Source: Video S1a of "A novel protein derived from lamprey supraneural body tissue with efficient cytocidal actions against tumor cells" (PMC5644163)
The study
The authors purify a protein, called LIP (lamprey immune protein), from secretions of the supraneural body tissue of adult lampreys, make a recombinant version in E. coli, and test what it does to cultured human tumour cells and to tumour xenografts in mice.

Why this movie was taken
It belongs to the part that tests recombinant LIP on cultured cells. It shows live MCF-7 cells (human breast adenocarcinoma line) in a coverglass-bottom dish with LIP at 37 °C; the matching figure legend gives 0.5 µg/mL. Imaging was on a Zeiss LSM 780 inverted microscope. There is a single panel in greyscale transmitted light with a relief (DIC-like) look; no fluorescent marker is shown or mentioned for this movie, so grey levels do not report any particular molecule. Scale bar 10 µm. No clock is printed and the frame interval is not stated; nor is it stated whether LIP was added before or after the first frame. No untreated control is shown in this file.

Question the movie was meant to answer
Does the appearance of MCF-7 cells change during exposure to LIP, and if so, how and where in the cells?

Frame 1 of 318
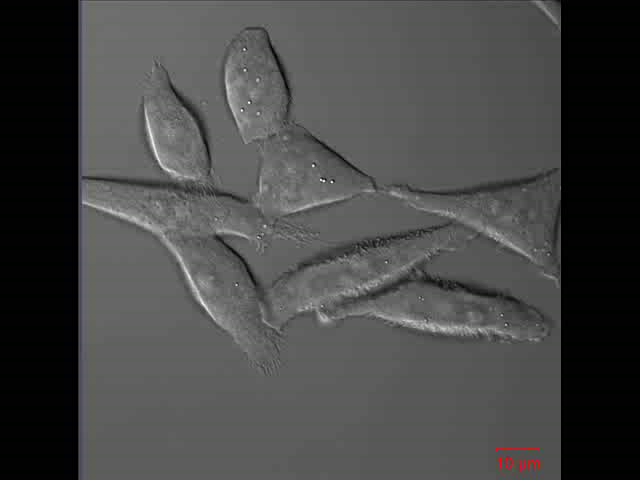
These are adherent MCF-7 breast cancer cells, whose shape depends on an intact plasma membrane, an actin cortex beneath it and adhesions to the glass. The membrane keeps ion gradients in place, Na⁺/K⁺ pumping offsets leaks so the cell does not swell, and the cortex holds the membrane against internal pressure. The experiment asks whether LIP disturbs any of this. From other work, LIP combines a jacalin-like, sugar-binding domain with an aerolysin-like, pore-forming one, so the cell surface is a plausible first target; this frame cannot test that.

At this moment the cells look structurally intact. They are spread as spindles and polygons, with sharp continuous borders and no ballooning blebs, though one small knob sits at the tip of a lower cell. Fine processes, filopodia or retraction fibres, fan from several cell ends and reach onto neighbours, and short microvillus-like projections fringe the two lower cells. The retraction fibres, if that is what they are, would mean some edges have recently pulled back. The cytoplasm is finely granular, with a few refractile droplets, probably lipid. The cells touch only loosely, rather than forming the cohesive islands typical of MCF-7. Because LIP may already be present, this is a starting state, not a proven untreated baseline.

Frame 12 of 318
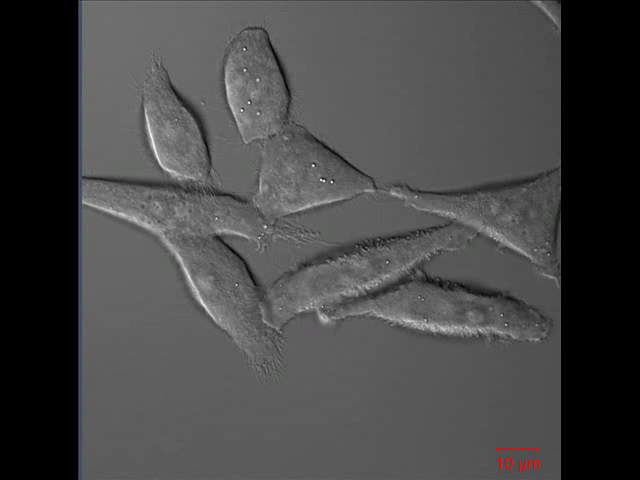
The cells are still holding their volume and shape, so if LIP is already acting on them, it has not yet visibly overwhelmed the pumps or the cortex. Every cell outline stays in register, the lipid-like droplets keep their places, and no blebs have formed; the small knob on the lower cell is unchanged. This does not exclude LIP binding or early small pores, because ion leaks that pumping can offset would not show in this contrast.

No movement can be claimed for the fine processes either. The fringe at the free end of the lower-left spindle cell and the hairs around the two upper cells become more complete, but the opening frames are so heavily compressed that these thin structures were cut off at block edges. Whether the fringe is made of growing filopodia or of retraction fibres left by a withdrawing edge therefore stays open.

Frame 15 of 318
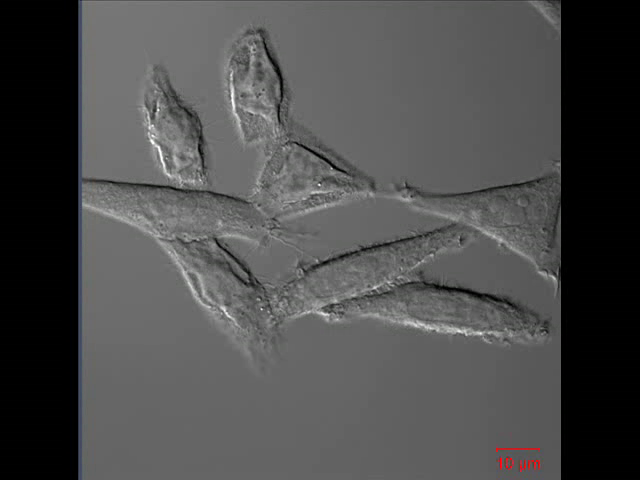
The cells have lost their smooth, full contours all at once, and the change is uneven between them. In the two upper cells, the triangular cell and the lower-left spindle, the thick cell body appears to have drawn inward. A thin granular margin stays on the glass, and folds and steep ridges now cross surfaces that were smooth. This looks more like contraction or partial collapse than swelling, with adhesions still pinning the edges. The two fringed lower cells keep their overall spindle shape, and no ballooning blebs appear.

The dense fan of processes at the end of the horizontal cell now reads as a few strands, one reaching toward a neighbour. Blurred strands remain where the fan was, and the fringe at the spindle's tip blurs too, so focus has probably risen off the glass and little of the fan need have retracted.

The change comes as one step, then stops, so recording probably paused, perhaps to add LIP. The focus change could hide droplets and exaggerate ridges. LIP disturbing the membrane and cortex is plausible, but medium exchange or osmotic shrinkage could look similar.

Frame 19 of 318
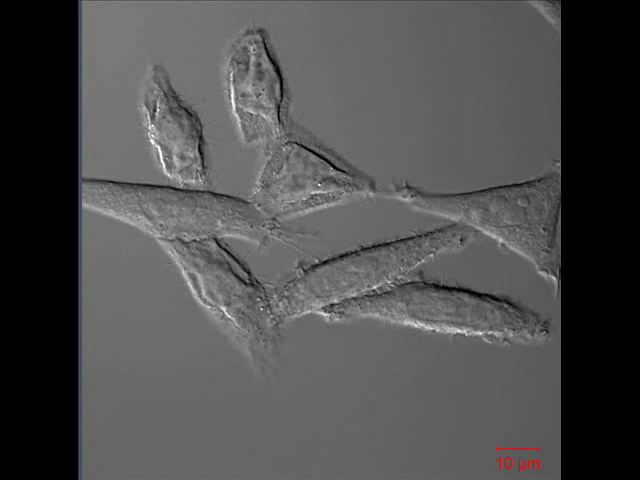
The cells hold the contracted state they reached in the previous step, with no further shrinkage, swelling or blebbing. The ridges and thin granular margins of the upper cells, the triangular cell and the lower-left spindle all keep their positions, so the edge adhesions are probably still anchored. Only one new image was recorded in this interval, so this is a weak test of whether membrane failure is under way.

The finer detail now visible probably reflects less compression, not new structure. Thin, straight hairs extend from the upper-left cell toward its neighbour, compatible with retraction fibres or stable filopodia. The horizontal cell and the two fringed lower cells show faint oval outlines, probably nuclear envelopes, some with rounded bodies inside that may be nucleoli. Those nuclei therefore look intact, without obvious condensation or fragmentation. This stability cannot separate a slow or partial LIP effect from a settled response to medium exchange or osmotic change.

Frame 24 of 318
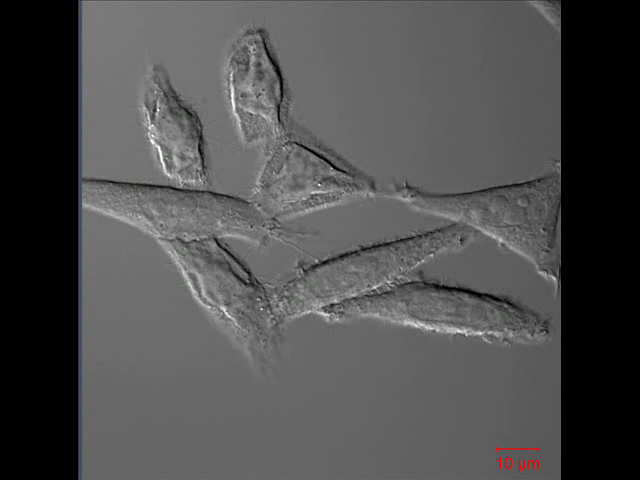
The cells cannot be judged for change here, because these frames repeat a single exposure. The contracted cells, the fringed cells, the horizontal cell's probable nuclear outline and the strand linking the triangular cell to its right-hand neighbour are all simply held. The stillness of even the finest hairs and granules therefore does not mean that motility or organelle movement has stopped, and it says nothing for or against LIP acting on the membrane.

The state on view is still informative. The upper cells, triangular cell and lower-left spindle remain drawn in above thin attached margins, none carries a bleb, and cell-to-cell strands are unbroken.

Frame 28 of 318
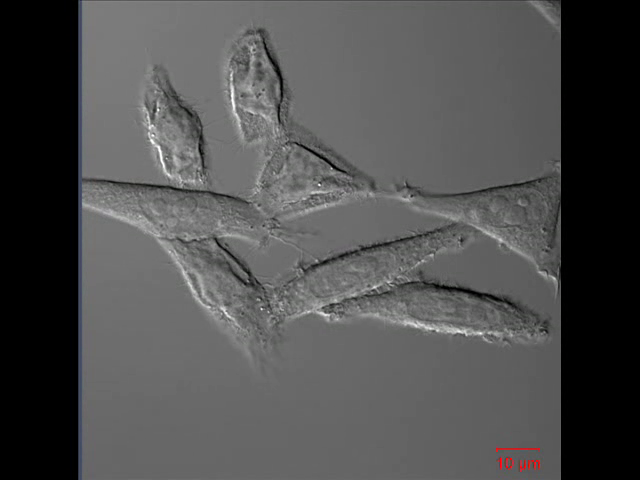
The cells keep the contracted shapes they already had, with no new swelling, blebbing or shrinkage. The ridges and granular margins of the upper cells, and the hairs between them, stay in place. This still gives no sign of membrane failure, but one new image is a short test.

The cell interiors are easier to read. The upper fringed cell shows a long oval, probably its nucleus, with elongated bodies inside. Rounded bodies stand out in the right-hand cell and the horizontal cell. The smaller ones fit the prominent nucleoli common in cancer cells. The largest, about 4–6 µm across, are big for single nucleoli and could be clustered nucleoli, nuclear lobes or vacuoles.

The clearer nuclei arrive with the new image, so this is probably more than recovery from compression. Toxin-driven ion and water entry can make nuclei stand out, but so can a focal plane creeping up through the cell. With no edge shifting, the movie cannot yet separate the two.

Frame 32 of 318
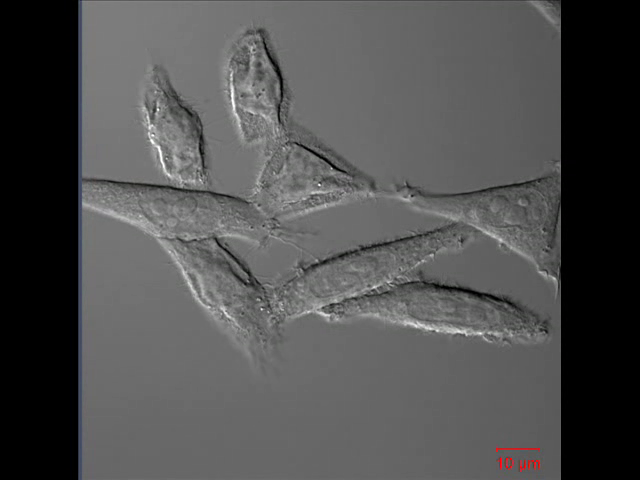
The cells still hold their borders, ridges and thin margins, with no swelling, blebbing or further contraction, so membrane failure remains unsupported. The one difference, small and late in the interval, is inside the flatter cells. The probable nuclear margins of the horizontal cell, the right-hand cell and the lower fringed cell look slightly crisper, while the rounded bodies within keep their size and place.

In this contrast, a nucleus stands out more when its refractive index departs further from that of the cytoplasm. Ion and water entry through LIP pores could do this by diluting the cytoplasm or swelling the nucleus. However, neither the nuclei nor the cell outlines have measurably enlarged, and a slight focus or compression change would look the same. The clearer outline in the horizontal cell seems to enclose its rounded bodies, which modestly favours nucleoli or nuclear folds over cytoplasmic vacuoles.

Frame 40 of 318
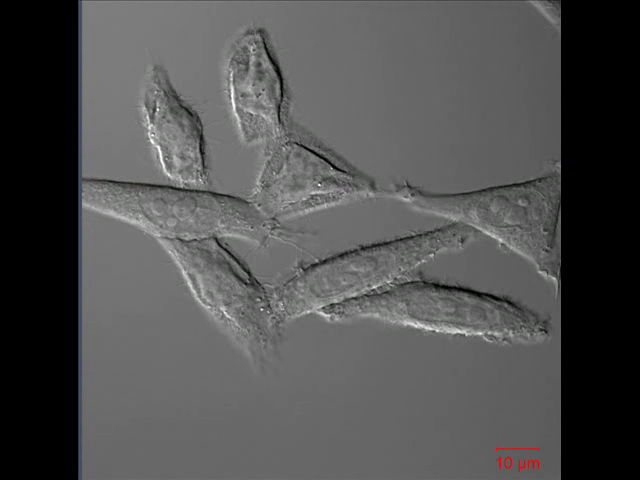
The cells still hold their volume and attachments, with no border shift, bleb or further contraction, so nothing yet shows the membrane or cortex giving way. The slight sharpening of nuclear detail continues. In the horizontal cell, the outline enclosing the rounded bodies is a little clearer, and the largest body now shows small internal structure. The curved bodies inside the upper fringed cell's nucleus also stand out slightly more.

None of these nuclei or bodies has measurably enlarged. That argues against nuclear swelling of any size, but not against a subtle refractive change, such as cytoplasm diluting or chromatin rearranging as ions leak through LIP pores. The sharpening has now advanced in small steps over several separate images while surface hairs and granules gain nothing, so it is not just recovering compression. Slow focal drift up toward the nuclei is the simplest explanation. The internal structure makes a plain fluid vacuole less likely for the largest body; a nucleolus or nuclear fold fits better, though this contrast cannot identify it.

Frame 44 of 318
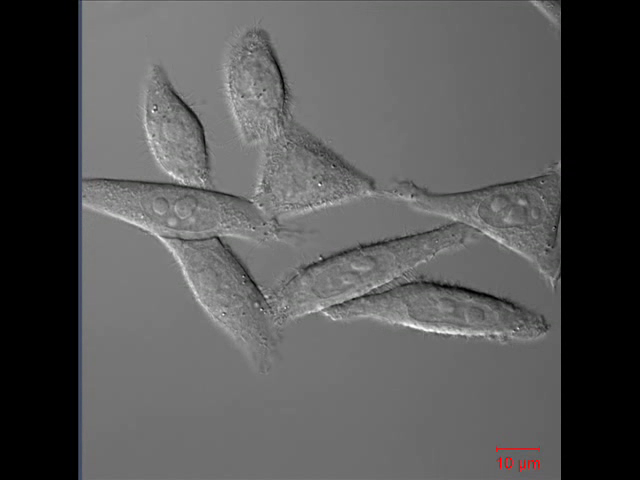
The contracted cells have filled out again. In the two upper cells, the triangular cell and the lower-left spindle, the folds and steep ridges are gone, and the cell bodies bulge smoothly to nearly the same footprint they had kept on the glass. Edge adhesions therefore held while the shrinkage reversed, so this was not irreversible collapse. Water re-entry is a likely cause, either as recovery from an osmotic or medium-exchange shock or as early swelling from LIP pores; a focus change may also hide some surface ridges.

The nuclear envelopes and rounded, nucleolus-like bodies now stand out sharply in the horizontal, right-hand and lower fringed cells, with at most slight nuclear enlargement. Diluted cytoplasm or a focal plane nearer mid-nucleus would both do this. No blebs appear.

The refilling comes as a single step, with a jump in background brightness like the one at the contraction. Recording probably paused again, so the refilling could have been slow or fast, and the medium may have been disturbed.

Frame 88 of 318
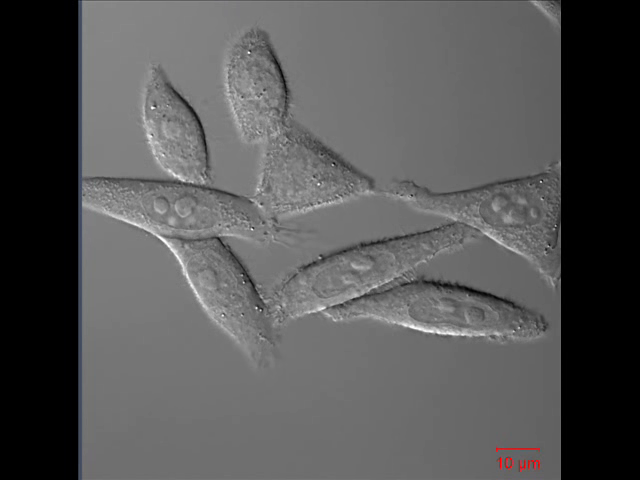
The cells are now changing slowly rather than in steps, and the first sign of swelling is measurable. The lower fringed cell's nucleus widens by about 5% across its short axis and the cell body around it by a similar fraction, with the long axis unchanged; the right-hand, horizontal and upper fringed nuclei widen by about 2–3%. Footprints are otherwise almost constant, so adhesions and cortex are holding against whatever pressure is inside. In the lower-left spindle cell, a nuclear outline and a rounded, probably nucleolar body emerge that were barely visible before. Meanwhile the fine hairs around the upper-left cell and the cell beside it become shorter or fainter, and the spindle's free tip looks about 1 µm shorter.

Mild swelling could link these changes, because diluted cytoplasm would make nuclei stand out and a tightening surface would absorb microvilli. LIP pores admitting ions and water could drive it, but so could continued osmotic recovery. Slight focal drift away from the glass would also blur the hairs and change the nuclear section. The horizontal cell's end strands persist, and no large blebs appear, so gross membrane failure remains unsupported.

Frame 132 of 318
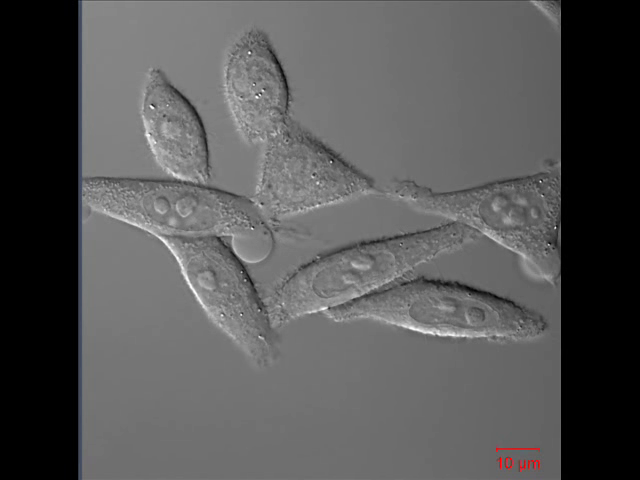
The cells have begun to bleb: in places the plasma membrane now balloons away from its actin cortex under internal pressure. The horizontal cell forms a small bud beside its end strands, which swells steadily into a smooth dome about 9 µm across without retracting. A second bleb starts slightly later at the lower corner of the right-hand cell, followed by small ones at that cell's upper corner and the horizontal cell's far end. Their interiors lack the granules of the cell body, so they probably hold watery cytosol, with organelles held back by the cortex or cytoskeleton.

The lower fringed and right-hand nuclei widen by about another 7% across their short axes, while the others gain 2–3%. Together with the blebs, this favours real swelling over focal drift alone. LIP pores admitting ions and water would fit, perhaps with weakened membrane–cortex attachment, but myosin-driven pressure or another injury could also produce blebs. The bleb membrane still holds a smooth dome, so it has not visibly burst, though it could be leaky. The upper cells, triangular cell and two fringed cells remain unblebbed.

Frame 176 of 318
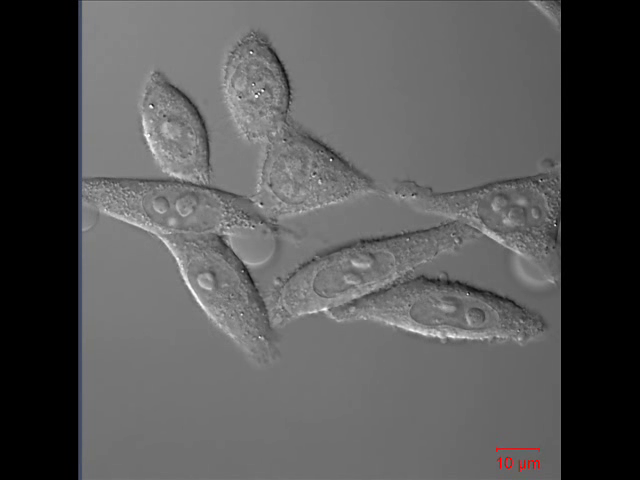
Blebbing is spreading from cell to cell, so more of the population is losing the hold of cortex on membrane. The two fringed cells, unblebbed until now, sprout small buds about 1–2 µm across. These appear first near the upper cell's right end, then along both edges and at the tip of the lower cell. The right-hand cell's corner bleb and the horizontal cell's far-end bleb keep enlarging, while the first large dome grows only slightly, to about 10.5 µm, and its rim softens, probably as it bulges out of focus.

None of the large blebs retracts. Contractile blebs elsewhere expand for 10–30 seconds, then shrink back over 1–2 minutes as a cortex reforms beneath them [PMC4632591], so persistence favours sustained water entry or failed cortical repair, as LIP pores could cause, though the unknown interval weakens that comparison.

The lower fringed nucleus widens by a further 8% or so and the right-hand nucleus by about 5%, a slow swelling that other nuclei share only weakly. The triangular cell's nuclear outline emerges without blebbing, fitting cytoplasmic dilution or slight focal drift. Bodies stay attached and hairs persist on the upper cells, so surface membrane is not fully smoothed out.

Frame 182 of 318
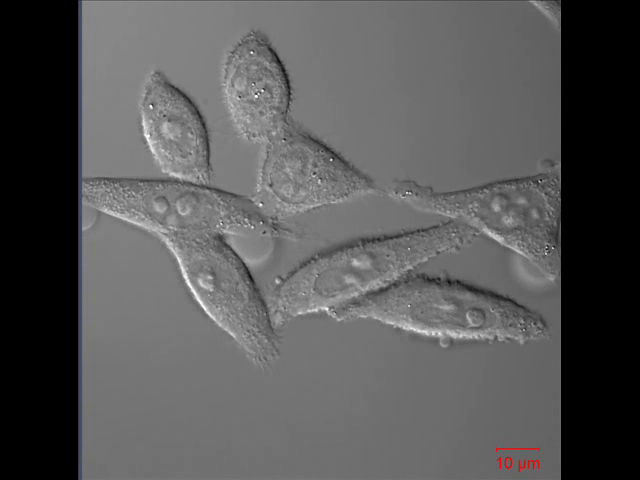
The blebs persist while the cell bodies stay anchored, but most of what changes here is the depth being viewed, not the cells. In one abrupt step, nuclear outlines soften in the horizontal, lower-left spindle and fringed cells, just as hairs sharpen at the spindle's tip and small granules appear near the right-hand cell's lower corner. Nuclear collapse and simultaneous hair regrowth are unlikely, so the focus probably moved toward the glass.

Some of the hairs that had faded were therefore only out of focus, and the clearer nuclear outlines are weak evidence for diluted cytoplasm. The widening of the lower fringed and right-hand nuclei is different: it largely survives this focus change, so those nuclei have probably swollen or spread, whereas most of the horizontal nucleus's small widening does not survive.

The large domes remain, blurred, at the horizontal and right-hand cells, as expected if these bulges sit above the glass-attached layer. The lower fringed cell's underside bud looks wider, now about 3 µm, which may be growth or sharper focus. Blebbing therefore still stands as the firm evidence of membrane–cortex failure, compatible with LIP pores, but not proof of them.

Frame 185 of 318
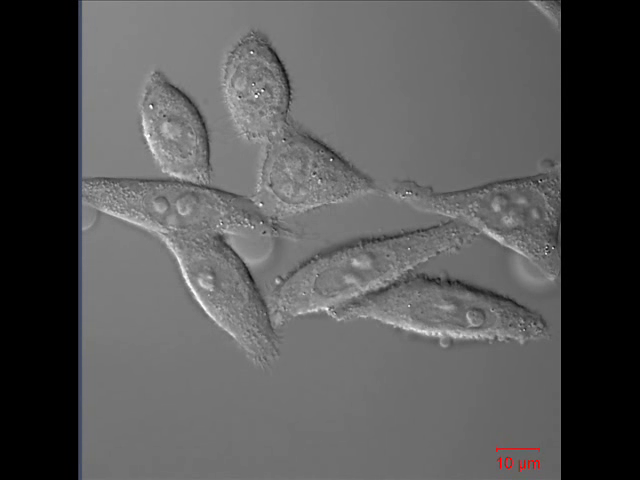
The cells cannot be judged for change here, because these frames repeat one exposure. The large domes on the horizontal and right-hand cells, the lower fringed cell's underside bud of about 3 µm, the nucleolus-like bodies and the hairs at the spindle's tip are simply held in place. The bud's constant width therefore does not decide between growth and sharper focus as the cause of its earlier widening, and the steady domes do not show that water entry has balanced against membrane tension.

The state on view remains uneven. The upper cells and the triangular cell have no clear blebs, while their neighbours do, so cells in one dish differ in how soon membrane and cortex separate. Nothing here adds to or weakens the case for LIP pores.

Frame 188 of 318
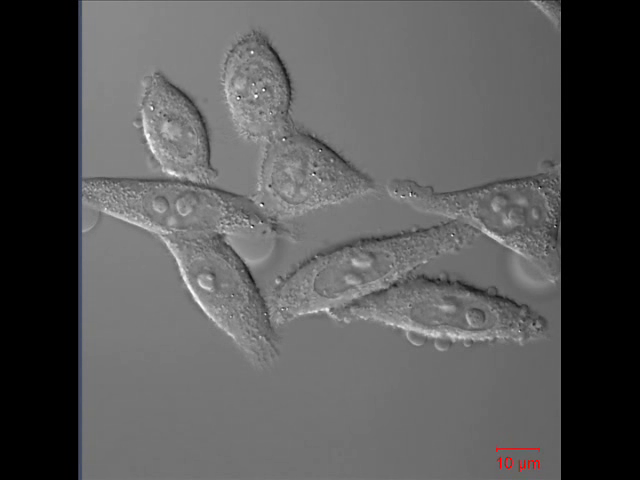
The cells are blebbing more widely, as membrane detaches from cortex at new sites and in a previously spared cell. The lower fringed cell's underside bud grows from about 3 to 4 µm, and a new bleb beside it is already about 4.5 µm, with smaller ones along the upper edge and tip. The upper-left cell, unblebbed until now, carries small blebs at its tip and sides.

Most of this comes as one step. Droplets have moved within the upper cells, so real time probably passed unrecorded. Nuclear outlines sharpen as the spindle's tip hairs blur, which suggests focus moved up and may have revealed some buds. But the upper-left cell showed no blebs before focus dropped, so its blebs are probably new.

The right-hand cell's process beside the triangular cell is now inflated and rounder, with its droplets inside, so swelling reaches this thin extension too. The fine strands between the two cells look fainter, but the focus change explains that as well as detachment would. LIP pores driving water entry fit this spread, though cortical weakening alone could too.

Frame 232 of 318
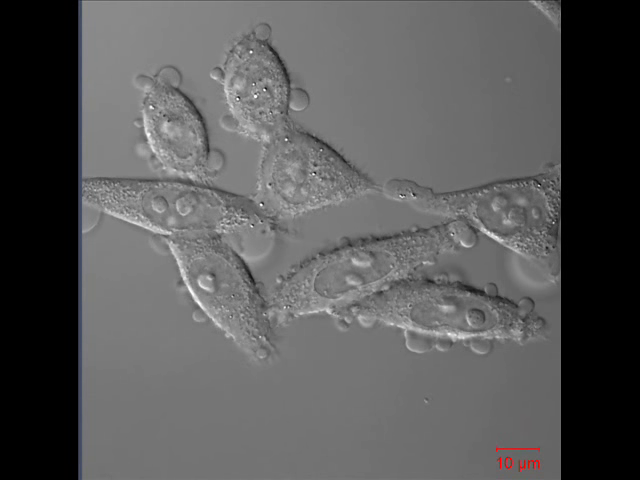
Blebbing now reaches all but one of the cells in full view, as membrane separates from cortex at many independent sites. The upper fringed cell's right end swells first, into a bleb about 5 µm across. The upper-right cell, previously spared, then buds on its left side, right side and top, and the upper-left cell gains late, fast-growing blebs at its tip and lower flank. The lower-left spindle also buds along its edge and at its tip. On the lower fringed cell, the largest underside bleb broadens to about 6 µm, perhaps by merging with a neighbour.

The first large domes have nearly stopped growing, so membrane supply or tension may now limit them. New blebs enlarge without retracting, while most cell bodies and nuclei barely change size. This fits continued water entry through LIP pores relieved at weak cortical sites, although cortical injury alone remains possible. The triangular cell stays unblebbed, and a fine strand still joins its tip to the inflated process of its right-hand neighbour.

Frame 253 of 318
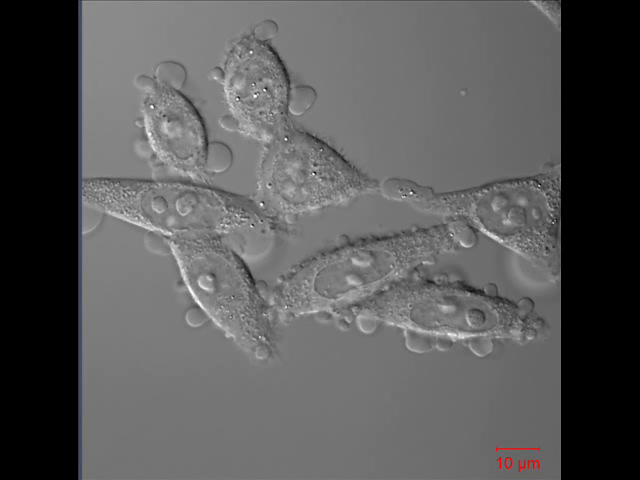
Blebbing now probably reaches the last spared cell in full view, while the recently formed blebs keep inflating. The triangular cell shows a bud about 2 µm across on its lower edge, late in the interval. The upper-left cell's lower-flank bleb grows steadily from about 4 to 6 µm and its top bleb to about 7 µm. The upper-right cell's right bleb and the lower-left spindle's edge bleb also enlarge.

Small blebs on these same upper cells barely change, nor do the first large domes. If pressure is shared across a cell, this suggests that local membrane supply or cortical attachment decides which blebs expand. None clearly retracts, so cortical repair is not visibly reclaiming them.

Cell bodies, droplets and nuclei stay nearly fixed. The blebs are small enough to fill by drawing cytosol from the body without visible shrinkage, so their growth alone does not show that more water is entering. LIP pores remain plausible, not shown.

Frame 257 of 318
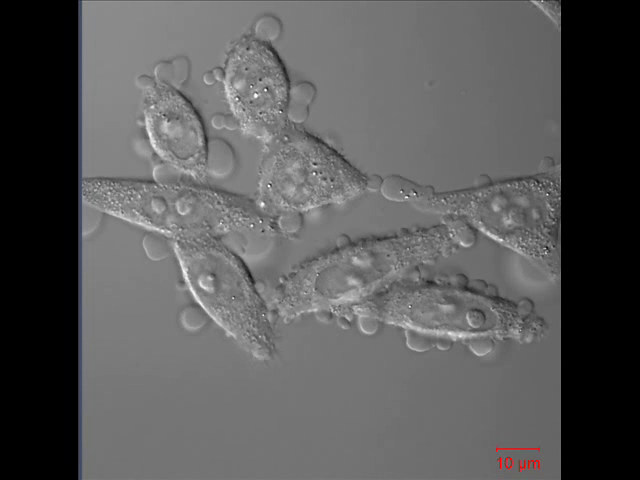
The cells are blebbing further, and several upper-cell blebs are now double-lobed. The upper-left cell's top bleb and the upper-right cell's left, lower-left and right blebs each show two lobes. Membrane has probably detached beside older blebs, or a partly rebuilt cortex inside them has confined growth to weak spots. The triangular cell's tip and the right-hand cell's upper edge also carry new or newly visible blebs.

This arrives in one step. Droplets have moved, so time probably passed unrecorded. Softer nuclear outlines and sharper granules suggest focus also dropped toward the glass, which may have revealed some lobes. The bud under the triangular cell has grown from about 2 to 5 µm and now lies against the horizontal cell's tip, so my assigning it to the triangular cell is uncertain.

The lower-left spindle's tip bleb loses its crisp outline and becomes a broad bright bulge in the same place, as expected if it lies above the new focal plane rather than having retracted or detached. Bodies stay attached and most blebs hold, so gross bursting is still not evident; LIP pores remain plausible but unproven.

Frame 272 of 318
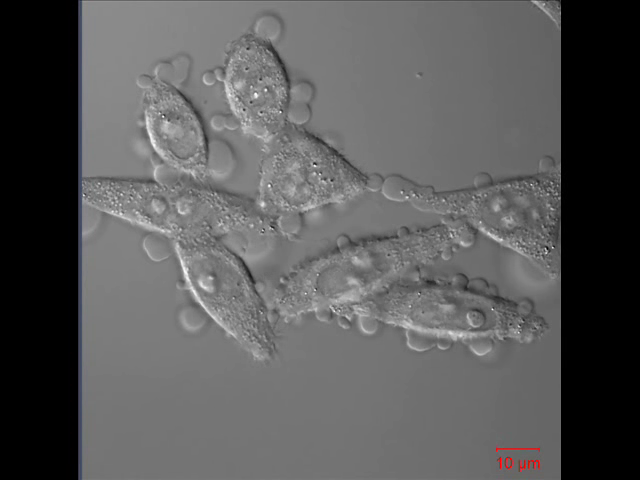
The cells still bleb, but growth is now slow and local. Most established blebs keep nearly the same size, while small blebs about 2–3 µm across appear along the upper fringed cell's upper edge and near its right end, and those on the right-hand cell's upper edge become fuller or better focused. The upper fringed cell's end bleb looks smaller, which could be the first partial retraction. Softer nuclear outlines and sharper tip hairs suggest a lower focus, so none of these size changes is certain.

The upper-right cell's right bleb now reads as two nearly separate spheres, favouring neighbouring membrane detachments over one constricted bleb.

In the swollen process between the triangular and right-hand cells, droplets shift and granules lie further along, so some blebs admit organelles and the cytosol there stays mobile. Bodies remain attached and the large domes unburst. Membrane–cortex failure persists without visible lysis; LIP pores could cause it, but small leaks would be invisible here.

